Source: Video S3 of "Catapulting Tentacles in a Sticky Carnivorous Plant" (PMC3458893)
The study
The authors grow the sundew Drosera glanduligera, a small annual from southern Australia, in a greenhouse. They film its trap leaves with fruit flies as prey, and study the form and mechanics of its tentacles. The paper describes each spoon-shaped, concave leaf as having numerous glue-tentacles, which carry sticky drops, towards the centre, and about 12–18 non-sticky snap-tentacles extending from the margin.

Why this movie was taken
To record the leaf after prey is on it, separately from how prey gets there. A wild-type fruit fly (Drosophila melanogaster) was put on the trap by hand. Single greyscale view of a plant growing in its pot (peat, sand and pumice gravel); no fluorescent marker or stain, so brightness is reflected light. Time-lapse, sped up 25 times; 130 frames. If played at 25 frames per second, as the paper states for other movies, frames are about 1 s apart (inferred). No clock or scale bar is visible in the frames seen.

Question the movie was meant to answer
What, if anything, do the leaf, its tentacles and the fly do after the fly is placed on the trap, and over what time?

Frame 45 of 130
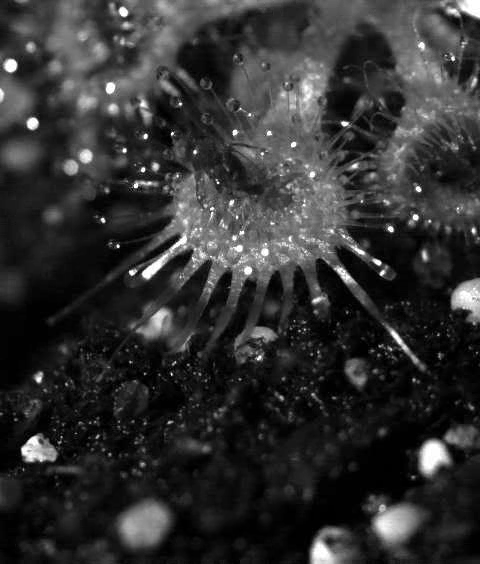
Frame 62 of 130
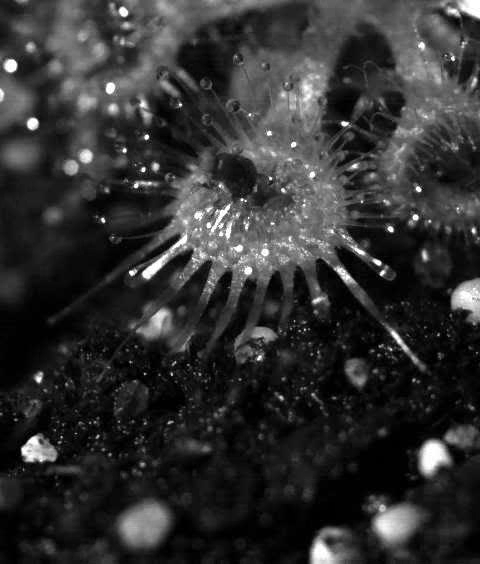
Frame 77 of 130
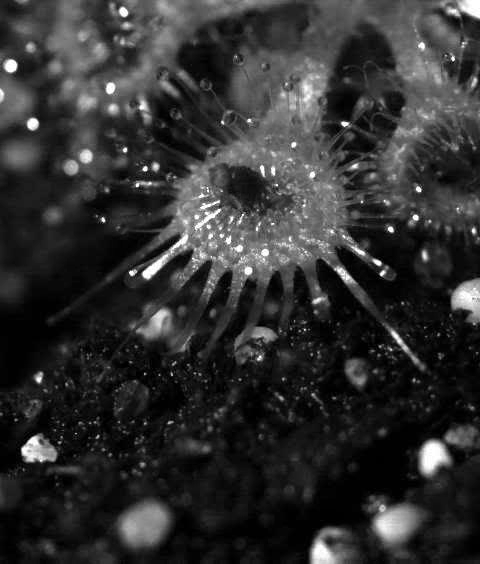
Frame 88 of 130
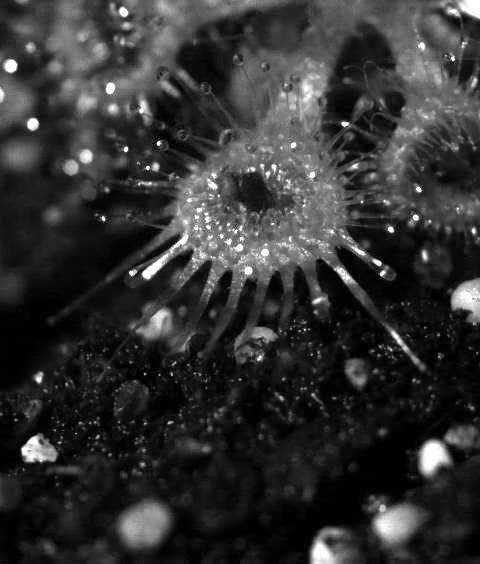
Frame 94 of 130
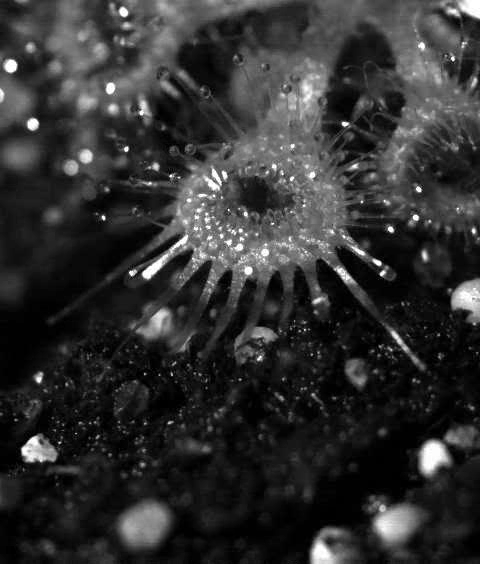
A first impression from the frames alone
Tentacles clear of the prey bend in a one-sided, staggered order. Seen: drops visibly clear of the fly start moving bladeward first on the entry flank, then near and beyond the rear rim, with the farthest starting last. Visible marginal tentacles facing the neighbouring trap stay put to the end. Established: sundew tentacles generate action potentials, and prey can recruit tentacles it does not touch. Inference: the delays of tens of seconds point to slow or repeated signalling, accumulation of several stimuli before bending, or stimulation renewed as the fly moves. A single fast wave would be expected to start them closer together. The one-sidedness suggests a signal that fades or stays within sectors.

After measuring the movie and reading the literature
Apparently untouched sundew tentacles bend in slow order
After a fly was put on one sundew leaf, sticky tentacles bent inward one after another over about a minute, mostly earlier the nearer they were to where the fly had lodged, including nine whose drops stayed well clear of its visible body, while ten tracked drops farther off stayed still.

No test of cause exists here: one leaf, one fly, no electrical or calcium record, no touch of the quiet tentacles, and no other movie that resolves them. What follows is about order and place; signalling is inference.

A sundew must fold tentacles over prey that touches only some of them. Of 27 outlying drops scored, 17 move inward from frames 47 to 114 and 10 stay within 1 px to the end. Drift is under 0.6 px before correction. Two of the quiet drops flicker by 1.1 px near frame 102 and return.

The earliest mover was not clear of prey: the fly lay on its drop. Seven more came within 35 px of the fly, and a leg stretches near two of them. Nine stayed at least 50 px from its visible body until they moved, though three of these moved only about 2 px. Thin legs, threads and stalk contact cannot be excluded.

For the 16 movers left after removing the first, a blind search found that onset is best ordered by distance from about where the fly's head and thorax lodged on the rear-left rim (rho 0.91; p<0.0002 allowing for the search). The order survives other thresholds, and dropping the weak or the leg-near tentacles. Three results count against it: including the first mover lowers rho to 0.70; the nine clear drops alone point to an origin nearer the leaf centre; and four tentacles start within three frames. So distance matters, but the exact origin is uncertain and there is no clean front.

The rim at the flank stays still while its tentacle sweeps in, and most of the rear rim is still at onset, so the tentacles bend rather than being towed.

The quiet side is almost wholly farther from the inferred origin than any of those 16, so side and distance cannot be separated. But six quiet drops should have moved by frames 96-127 on the fitted line and did not. Fading, sector limits and insensitivity all remain.

The nearest paper, on D. spatulata, shows slow calcium waves from tentacle bases and signals in tentacles seemingly not touched. Work on D. capensis says such communication bends untouched marginal tentacles. Delays of 9-51 s in other sundews could also produce much of the stagger. The source paper reports only draw-in and direct touch. This is a modest new case of known behaviour.

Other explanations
1. Direct contact, each tentacle with its own delay (about 25%). For: 8 of 17 movers come within 35 px of the fly; A was covered and a hind leg nears K and L; response times of 9-51 s are published for two other sundews. Against: 9 drops stay at least 50 px away, though the mask misses thin parts.

2. Passive pull by struggling or rim deformation (about 5%). For: one rear patch, (245,135), reads (1,2) px at frame 56 and drifts 3 px by frame 130 with a poor match, and rear patches jump at some late frames. Against: flank rim and most rear rim still at onset; curved stalks; paper saw no further leaf-blade movement.

3. Drift, focus or drop shrinkage (under 5% for the large movements; open for D, M and N at about 2 px).

4. One fast wave: fits the F/H/J/T cluster, but not K 55 to M 114 unless delays vary widely.

5. Still side: fading, sector limits or insensitivity, undecided. The still drops are 113-202 px from the inferred origin; responders without A reach 116 px, so side and distance are confounded. The fit predicts X at 96, Q at 108, r1 at 115, r2 at 117, r7 at 124 and r8 at 127, none of which moved lastingly. This speaks against a plain unfading front.

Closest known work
Nearest: PMC9335315 (opened), D. spatulata. Same: movement of stimulated tentacles 'and others nearby', slow calcium waves from tentacle bases, and in nine experiments signals in tentacles seemingly not touching the fly. Differs: calcium in another species; no map of bending order in the main text I read.

PMC10181276 (opened), D. capensis: says several action potentials are needed per bend, that they do not pass into trap tissue, and that tentacles communicate so all marginal tentacles without prior contact bend. Same: the explanation. Differs: 'all', versus 17 of 27 drops within two minutes here.

PMC9740574 (opened at search hits): response times 9-51 s, other species.

Darwin 1875, from memory, not opened: an impulse radiating from stimulated glands and weakening with distance, with one-sided bending. A close lead.

Left as new: the onset order in one D. glanduligera leaf.

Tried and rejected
A tracker with a continually refreshed template hid slow motion, so it was replaced. Resting place and entry point do not order the onsets significantly. Order round the rear rim was only suggestive (rho -0.61, p=0.06, n=10). An origin picked by eye (225,165; rho 0.87) was replaced by a blind search with permutations and subset tests. A motion map of S1 was swamped by compression. Passive movement of the rim was tested and mostly rejected.

